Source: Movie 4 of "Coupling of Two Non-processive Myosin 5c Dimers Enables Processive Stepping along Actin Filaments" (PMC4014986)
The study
The authors purify human myosin 5c fragments made in Sf9 insect cells and measure their ATPase kinetics. They also join two double-headed fragments (Myo5c-HMM dimers) on a DNA scaffold, with the motors 6.8, 18 or 36 nm apart, and test how single dimers and joined pairs behave on actin filaments.

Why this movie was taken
It is one of three movies of joined pairs, here with the shortest spacing, 6.8 nm. It is an in vitro single-molecule assay with purified proteins, without cells, by TIRF microscopy at 1 mM ATP. The scaffold carries one Cy3 dye at a 5' end, so a red spot should report a myosin-DNA complex. Actin filaments (rabbit skeletal muscle) were labelled with Alexa Fluor 488-phalloidin, but no separate actin colour is evident in the two frames checked. Single panel, 60 by 28 pixels, 472 frames. No clock or scale bar is visible; the frame interval and pixel size are not given for the movie.

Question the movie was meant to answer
What do spots of two myosin 5c dimers joined at this spacing do over time at this ATP concentration?

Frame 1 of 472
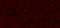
Each complex here carries four myosin 5c motor heads: two double-headed HMM fragments held 6.8 nm apart on a DNA scaffold, with one Cy3 on the DNA reporting where the whole assembly is. Each head hydrolyses ATP, binds actin, releases phosphate and swings its lever arm, then lets go after ADP leaves and a new ATP binds. At 1 mM ATP, that rebinding should be fast, so the time a head stays attached probably depends mainly on ADP release. Earlier work on single myosin 5c dimers found that their heads spend too little of the cycle on actin to walk far alone, unlike myosin 5a. The experiment therefore asks whether a linked partner can hold the complex on the filament while the other dimer is detached. The 6.8 nm link is much shorter than actin's roughly 36 nm helical repeat, so the two dimers may compete for sites or strain each other.

At the start, no complex is convincingly bound: the Cy3 signal is only faint, scattered speckle, with no spot standing clearly above it. Unbound complexes would diffuse too fast to form a sharp TIRF spot. The actin track is not visible either, so its course must be inferred from any later movement.

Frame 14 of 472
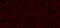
A myosin-DNA complex has landed, moved a short way and been lost, so at least one of its four heads was probably on actin for most of that visit. Its Cy3 is absent at frame 3, present from 4 through 13 and gone at 14. During these ten frames the spot's centre shifts by about 0.4 of its width (taken at half height), nearly all in one direction, and more than half of that comes in a single jump between frames 8 and 9. The jump is several times the scatter before and after it, so localization error is unlikely. It fits a motor that pauses and then steps forward, although a tethered wobble or a slide on weakly bound heads could look the same, and no filament is visible.

The abrupt loss probably means all heads let go together, though bleaching of the single Cy3 would look the same. The brightening over several frames is harder to explain by one dye switching on; the complex may have been drawn deeper into the evanescent field as more heads bound, or a second complex may have joined. One brief visit cannot yet show whether the linked partner prolongs attachment.

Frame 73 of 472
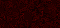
A second complex has touched down for only two frames, with long empty waits on either side. Its Cy3 is absent at 37, strong at 38 and 39 and almost gone at 40, with no measurable advance. It lies about three spot widths from the first visit, roughly along the direction in which that complex moved, so both may have bound the same unseen filament. Another signal, cut off by the edge of the field, shows at 16 and 17.

A two-frame visit could mean that one head bound strongly and let go before any of the other three heads took over. Nonspecific contact with the glass or quick bleaching would look alike.

The waits probably reflect how seldom a dilute complex meets this stretch of filament and gets a head from weak to strong binding as phosphate leaves. That landing rate is separate from how long four linked heads hold on once bound.

Cy3 has not visibly returned where the earlier complex was lost. This makes a brief dye blink less likely, but still cannot separate detachment from bleaching.

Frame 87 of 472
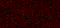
Another myosin-DNA complex has bound actin and let go, on about the same timescale as the first long visit: Cy3 is absent at frame 75, present from 76 through 86 and gone at 87. Two visits of ten and eleven frames suggest that four linked heads hold on only briefly, but a few events cannot give a lifetime.

The spot's centre shows no net advance from 76 to 81, then moves by about 0.3 of its width, mainly between 81 and 82. The shift is in the same direction as the first complex's. A shared direction is expected if both heads and filament are polar, and fits a short ATP-driven run better than tethered wobble, though no filament is visible.

Cy3 dims at 81 and 82, then by 85 is as bright as at 78, just before loss. This weakens my earlier idea of steadily increasing head attachment. The complex may swing away from and back toward the surface while one dimer holds it, but dye fluctuation, or a second complex landing after 82, could look the same.

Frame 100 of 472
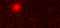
A third myosin-DNA complex has just been caught at the surface, probably by one or more heads passing from weak to strong actin binding as phosphate leaves. No complex is visibly held from 87 through 98, and then Cy3 stands far above the speckle at 100.

This complex reaches high brightness within two frames, unlike the first, which brightened over several. That fits direct capture from solution, with no need for slow recruitment of more heads. It cannot show how many of the four heads are attached, or whether the spot contains one complex or several. Sticking to the glass, or a brief pass near the surface, would look the same in a single frame.

The gap since the last loss is much shorter than the one before it, as expected if dilute complexes meet the filament at random. Movement and lifetime are still unknown: steady displacement in later frames would support stepping, whereas a fixed position would suggest tethering or nonspecific sticking.

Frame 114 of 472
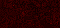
The complex caught at 100 probably walked along actin before letting go. Its Cy3 persists through 113 and is gone at 114, fourteen frames, somewhat longer than the earlier visits. The spot's centre shifts by about 0.7 of its width, almost half of it between 101 and 103, then more slowly with small reversals. This makes fixed sticking to the glass or a passing complex unlikely, and fits several ATP-driven steps during which at least one of the four heads usually stayed on the filament.

The filament's course can now be inferred. The three longer visits and the touch at 38 lie on one straight line to within about a tenth of a spot width, and all three longer visits moved along it toward the same end. Random drift on weakly bound heads should not agree in this way, whereas motors reading one polar filament should.

Cy3 drops to about a third between 100 and 101 and then fluctuates strongly, with peaks at 106 and 110. Permanent bleaching of one dye cannot explain those recoveries. The DNA may swing away from the surface and back, or the dye may fluctuate. Alternatively, frame 100 may have held two complexes, one of which left early, so part of the first shift may not be stepping. The final loss could be detachment or bleaching.

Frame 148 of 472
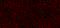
No myosin-DNA complex is held on the inferred filament between frames 114 and 148. The one bright signal is a single-frame appearance at 121, absent at 120 and 122 and nearly a full spot width to the side of that line. A complex that came close to the glass there without finding actin would look like this, and its immediate loss supports the idea that the longer visits depended on heads binding the filament.

Cy3 also does not reappear where the third longer visit ended, which makes a short dye blink a less likely explanation for that loss, though detachment and bleaching remain indistinguishable. The waits between landings vary widely, which fits chance encounters at low complex concentration. They say nothing new about how well the 6.8 nm link keeps four heads on the filament.

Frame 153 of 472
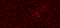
A further myosin-DNA complex has bound actin and let go in four frames, the shortest of the visits that show movement. Cy3 is absent at 148, strong from 149 through 152 and only a trace at 153, so release probably fell partway through that exposure, although dye fluctuation would look similar.

It landed on the inferred filament, close to where the first complex had ended its run. The spot's centre barely moves from 149 to 150, then shifts through 152 by about a fifth of its width, toward the same end as the earlier runs. A few ATP-driven steps could produce this; tethered wobble is less likely given the shared direction, but cannot be excluded over four positions.

A visit this short means that the four linked heads do not always hold on as long as in the run from 100. Their lifetime probably varies with the chance that all heads are detached at once, although Cy3 bleaching could cut an apparent visit short.

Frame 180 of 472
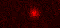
A fifth myosin-DNA complex with a measurable shift is probably walking along actin, and this is the longest visit so far. Cy3 is absent at 164, weak at 165, strong by 167 and still present at 180, so the complex has stayed sixteen frames and has not yet let go. It landed on the inferred filament within a fraction of a spot width of the previous landing.

From 166 to 180 its centre advances by about 0.6 of the spot's width toward the same end as every earlier run. The advance is uneven: the centre lingers near one place from 166 to 168, again from about 170 to 174 and again from 175 to 179, with forward moves of about a fifth of a width between. Such pauses and forward moves favour ATP-driven steps, with at least one of the four heads usually holding while others release and rebind. Each move could contain more than one step, and whether both linked dimers contribute is not visible. The centre appears to slip back between 165 and 167, but the signal is weak there.

Cy3 weakens around 172 and 175 to 179, then recovers by 180 without breaking the advance. Dye fluctuation or a changing height above the glass therefore seems likelier than one complex replacing another, though a second could have joined.

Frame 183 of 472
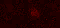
The fifth complex is probably still held on actin by at least one of its four heads, now for nineteen frames, which makes this the longest visit so far. Its Cy3 falls sharply between 180 and 181, then stays weak but above the speckle through 183, in the same place. Bleaching of the only dye should have removed the signal altogether, so the Cy3 may have fluctuated, or the DNA may have swung away from the surface while a head stayed bound. Alternatively, two complexes may have overlapped at 180 and one left or bleached. The single-frame drop makes this alternative more plausible than I allowed earlier, but the recovery after 175 means the dimming could again be temporary.

The complex shows no clear advance here. At its earlier pace, three frames would bring only about a tenth of the spot's width, too little to measure in so weak a signal, so this does not show that stepping has stopped.

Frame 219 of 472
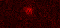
The fifth complex has let go of actin or lost its Cy3, and a sixth has probably been captured. Cy3 is still weak at frame 184 and gone at 185, so the fifth visit lasted twenty frames, the longest so far. The weak phase ended in loss without visible recovery, which leaves open that two complexes overlapped before 181 and the dimmer one outlasted the other. If it was one complex, its four linked heads kept at least one attachment through many ATP-driven steps, but one long visit among shorter ones cannot show that the 6.8 nm partner is responsible.

No complex is visibly held from 185 through 218. The Cy3 that appears at 219 lies on the same inferred filament, nearly a spot's width ahead of where the fifth vanished. A dark complex that kept walking would have covered about that distance or a little more, but more than thirty dark frames make a fresh landing likelier than one long blink. Whether this complex steps is not yet known.

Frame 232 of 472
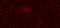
The sixth complex probably stepped along actin and has now let go or almost lost its Cy3. It stays bound from 219 through 231, thirteen frames, and its centre shifts by nearly half the spot's width toward the same end as all earlier runs. Its average pace, about four hundredths of a width per frame, matches the fifth complex's within the uncertainty, so nothing here suggests that the two linked dimers slow each other more than before. It too lingers between advances, for instance from 220 to 223.

Cy3 brightens gradually, most clearly after 223, is still strong at 231 and is only a trace at 232. A second complex landing near the first could brighten the signal, but both would then have to leave or bleach almost together. A single complex moving closer to the glass, dye fluctuation or one aggregate released as a unit is therefore at least as plausible. The trace at 232 could be release partway through the exposure, or a dimmed complex still held by a head.

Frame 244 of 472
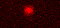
Two further complexes have probably landed on the filament where the sixth began its run. Cy3 is absent from 235 to 237, moderate from 238 to 240 without measurable movement, absent from 241 to 243 and strong at 244. Both returns lie on the inferred filament but behind the sixth complex's last position: the first by about 0.3 of a spot width, the second by nearly half, almost exactly where the sixth was first caught. Every run so far has gone the other way, so one complex that kept stepping with its dye dark is unlikely. The collapse by 232 is therefore more secure as an end of that visit.

Slipping backward along actin on weakly bound heads could also bring a complex back, but fresh capture is simpler, and the 244 signal is much brighter than at 240. Repeated landings here may mean that this stretch of filament is especially accessible, though chance could do the same.

A separate weak signal appears at 233 only, about a spot width to the side of the filament, which fits a complex passing near the glass without being held.

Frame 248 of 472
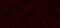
The complex caught at 244 probably took a few steps along actin before it let go or its dye went dark. Its Cy3 stays strong from 244 through 247, and its centre moves by about a fifth of the spot's width without any clear reversal, toward the same end as the earlier runs. That is at least the fifth complex's pace and favours ATP-driven stepping by heads that keep one another tethered, although four positions make a weak case alone.

Cy3 is gone by 248 with no intermediate dimming. All four heads releasing within about a frame, bleaching or a blink would each look like this. The whole field is somewhat dimmer at 248, but not by enough to hide so strong a signal. As a fresh capture, the visit lasted only four frames, as in 149 to 152.

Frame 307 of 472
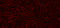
Two visits have occurred at the far end of the visible filament, followed by an empty field. Cy3 is absent at 258, strong from 259 through 261 and absent at 262 and 263; it returns faintly at 264, is strong from 265 through 270 and gone at 271. The second position lies about 0.4 of a spot width behind the first, against the direction of every run so far, so a second complex landing is likelier than one complex blinking as it walked.

Neither visit shows clear stepping. From 265 to 270 the centre advances by at most a twentieth of the spot's width, several times slower than the fifth complex, so these heads may have paused on actin or the complex may have been stuck. Both spots are partly cut off by the edge of the field, which limits the measurement and lets the first complex have left the view.

The loss at 248 now looks more secure, since no complex returned there after background brightness recovered. From 271 to 307 no complex is visibly held, which adds nothing about run length.

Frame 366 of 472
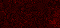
No myosin-DNA complex is held on the visible stretch of filament from 307 to 366. The clearest signal is a compact, bright Cy3 spot at 364 only, absent at 363 and 365 and most of a spot width to the side of the inferred filament. Like the flashes at 121 and 233, it fits a complex that came near the glass and found no actin to hold.

From 338 to 351 a faint glow persists along the edge where the filament should leave the field. A complex bound to the filament just outside the view could produce it, held for about as long as the longer visits. A second faint glow on the same edge, well off that line, comes and goes through 366 and does not advance. The weak, broad patch nearer a corner at 366 shows in that frame alone.

The wait for another landing in view has now passed ninety frames, nearly three times the earlier long waits, perhaps by chance or because fewer labelled complexes remain. This does not bear on how long four linked heads hold once bound.

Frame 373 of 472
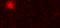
A new myosin-DNA complex has just been caught, probably as one or more of its four heads released phosphate and bound actin strongly. Its Cy3 is absent through frame 372 and far above the speckle at 373, so arrival took about one frame. Like the landing at 100, it fits direct capture from solution, and it needs no slow recruitment of heads. It lies on the inferred filament to within a few hundredths of a spot width, which favours actin over the glass. One sighting cannot separate one complex from several or show stepping.

The broad patch at 366 is already lost by 367, supporting a complex passing through the evanescent field without being held. The separate faint glow at the edge, off the filament, recurs until about 372 at nearly the same place; it may be a weakly fluorescent complex stuck to the glass or bound to another filament.

This bright landing is the first on the visible filament since 270. It shows that labelled, binding-competent complexes have not run out, so the long wait was probably at least partly chance.

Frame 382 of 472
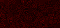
The newly caught complex stays in one place and is then lost, so unlike the fifth complex, it gives no evidence of walking. Its Cy3 persists from frame 373 through 379 and is gone at 380. Its centre scatters by only one or two hundredths of the spot's width, with no consistent direction. At the fifth complex's pace, six frames should have carried it about a quarter of that width. This stillness also shows that the slide itself is not drifting here and that the larger shifts of the earlier runs far exceed localization error for a bright spot.

Its place on the inferred filament makes actin binding likelier than sticking to the glass, though glass beneath the filament remains possible. If it was on actin, some heads may have been inactive, the two dimers may have hindered each other across the 6.8 nm link, or it may have paused and let go before its next step.

Cy3 is slightly weaker at 379, without accompanying movement, so brightness alone does not report stepping. Cy3 is still absent at 382, which fits release or bleaching, though a longer blink remains possible.

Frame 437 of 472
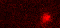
A new myosin-DNA complex has been caught beside a dimmer one that was already there. Its Cy3 is absent at 436 and among the strongest here at 437, so it landed within about one frame, probably by heads binding actin strongly. It lies on the inferred filament, within about 0.15 of a spot width.

The weaker flank toward the nearby edge is the neighbour: a faint signal present there from 424 through 436, in almost exactly the same place throughout and more than a spot width to the side of the filament. It is dim, fixed and off that line, so it is probably stuck to the glass or on another filament, and lying partly out of the evanescent field or having a fluctuating dye could explain its weakness. Because it stays put until the bright complex appears a full width away, the bright complex is a fresh landing and did not walk in from it. Stepping cannot be judged from one sighting.

From 382 through 423 no complex is convincingly held in view. A faint glow at the far end of the filament from 411 to 414 is cut off by the edge of the field, and a fainter one near it follows until about 419. The stationary complex lost by 380 has not visibly returned, making a long blink less likely.

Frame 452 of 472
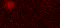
The bright complex caught at 437 has been lost without walking, and its dimmer neighbour has also gone dark. The bright one is strong through 441, weak at 442 and gone at 443, a visit of six frames, with the dim exposure at 442 perhaps caught partway through release. The neighbour stays visible beside it, persists through 447 and is absent at 448, still in the place it has held since 424.

From 437 to 441 the bright complex's centre shows no net advance, where the fifth complex's pace would give about a sixth of a spot width. Like the complex at 373, it lay on the inferred filament but did not step; the two linked dimers may have stalled on actin, it may have let go before its next step, or it may have stuck to the glass.

A new complex has been caught far away, absent at 447, faint from 449 and clearer at 452, with no measurable advance yet. It lies on the filament in almost exactly the place where the stationary complex sat from 373 to 379, so this site may capture complexes readily or tend to hold them, although two cases could be coincidence.

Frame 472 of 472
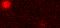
The complex caught at 449 probably walked along actin and is still held as the movie ends, twenty-four frames after landing, the longest visit here. It lingers where it landed until about 454, advances by about 0.4 of the spot's width by 458, then makes little progress through 471, all on the inferred filament and toward the same end as every other run. Averaged over pauses its pace is slower than the fifth complex's, but between 454 and 458 it is faster. The long pauses may be waits for a productive head, or the linked dimers may hinder each other there.

Cy3 fluctuates widely while the complex stays bound, strong at 457, weak at 461 and 464, strong at 466 and again at 472. The 472 level is therefore not new, but it comes with a further forward shift of nearly a fifth of a width in one frame. A step could do this, or a second complex landing just ahead.

The dim signal that returns from 458 lies within a few hundredths of a width of the neighbour last seen at 447. It is probably the same fixed, blinking complex, off the filament, which shows that Cy3 can go dark for about ten frames without release.

Overall, pairs at this spacing make short runs in one direction along one line, but visits vary widely, and this movie alone cannot show that linkage causes them.

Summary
Each complex links two double-headed myosin 5c fragments. ATP binding frees a head from actin, and phosphate release lets it bind strongly again; the complex stays on the filament only while at least one of four heads is attached. Although actin itself is not seen, every bright Cy3 signal held for more than one frame within the field lies on one straight line, to within about 0.15 of a spot width, so that line is probably a filament or bundle. Longer visits ran at 4–13, 76–86, 100–113, 149–152, 165–184, 219–231 and 244–247, each with a net shift toward the same end. Briefer touches came at 38–39 and 238–240. Two visits followed at the far end (259–261 and 264–270) without clear stepping, then about a hundred frames with no landing in view on that line. The complexes at 373–379 and 437–442 stayed put. The last, caught at 449, paused, advanced between 454 and 458 and remained at 472. Single-frame flashes at 121, 233 and 364, and a dim fixed signal at 424–447 and 458–472, lay off the line.

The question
The movie answers this partly. Joined pairs at 6.8 nm land one at a time, stay from two to at least 24 frames (typically about seven) and usually disappear within a frame. Eight visits shift measurably, all toward the same end of the same line, by about 0.2 to 0.7 of a spot width; the five clearest completed runs (4–13, 76–86, 100–113, 165–184, 219–231) average four to six hundredths of a width per frame. The two bright complexes that stayed fixed rule out slide drift as the general cause and show that localization error is much smaller. Short directional runs at 1 mM ATP are therefore well supported, probably ATP-driven walking on polar actin. If the spots are near the diffraction limit, the runs span very roughly 0.1–0.2 µm, only a few of the 36 nm steps known from myosin 5a (PMC3777900). Speed cannot be given without a time scale. Single myosin 5c dimers are known to have a low duty ratio and not to walk on single filaments, but they can move on actin bundles (PMC11008601), so without single dimers on this same track the movie cannot show that linkage causes the runs. Bleaching can mimic detachment.

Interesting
First, Cy3 weakens and recovers within visits (100–113, 449–472) while the complex stays on the line, and the dim fixed signal goes dark for about ten frames. The DNA may change height as different heads hold it, or Cy3 may fluctuate by itself. I am unsure which. A second dye on a myosin, plus an immobilized labelled scaffold as a control, could separate these.

Second, complexes advance in bursts separated by pauses (166–180, 449–472), and some on the same line never advance (373–379, 437–442). Closely linked dimers may block or strain each other, or the fixed ones may have inactive heads or stick to glass. My confidence in the difference is high; in its cause, low. Visible actin, actin-free controls and pairs with one inactive dimer would test it.

Third, landings recur at nearly the same places: 219, 238 and 244; 149 and 166, near where the first complex landed at 4; 38 and 100; 373 and 449. The returns at 238 and 244 lie behind the previous complex's end point, so fresh capture is likelier than a dark complex still walking. Some stretches of the filament may be more accessible, for example between surface attachments; with so few landings chance remains possible, so confidence is low. Landing statistics on visible filaments, two-colour complexes and bleaching-step counts could decide.

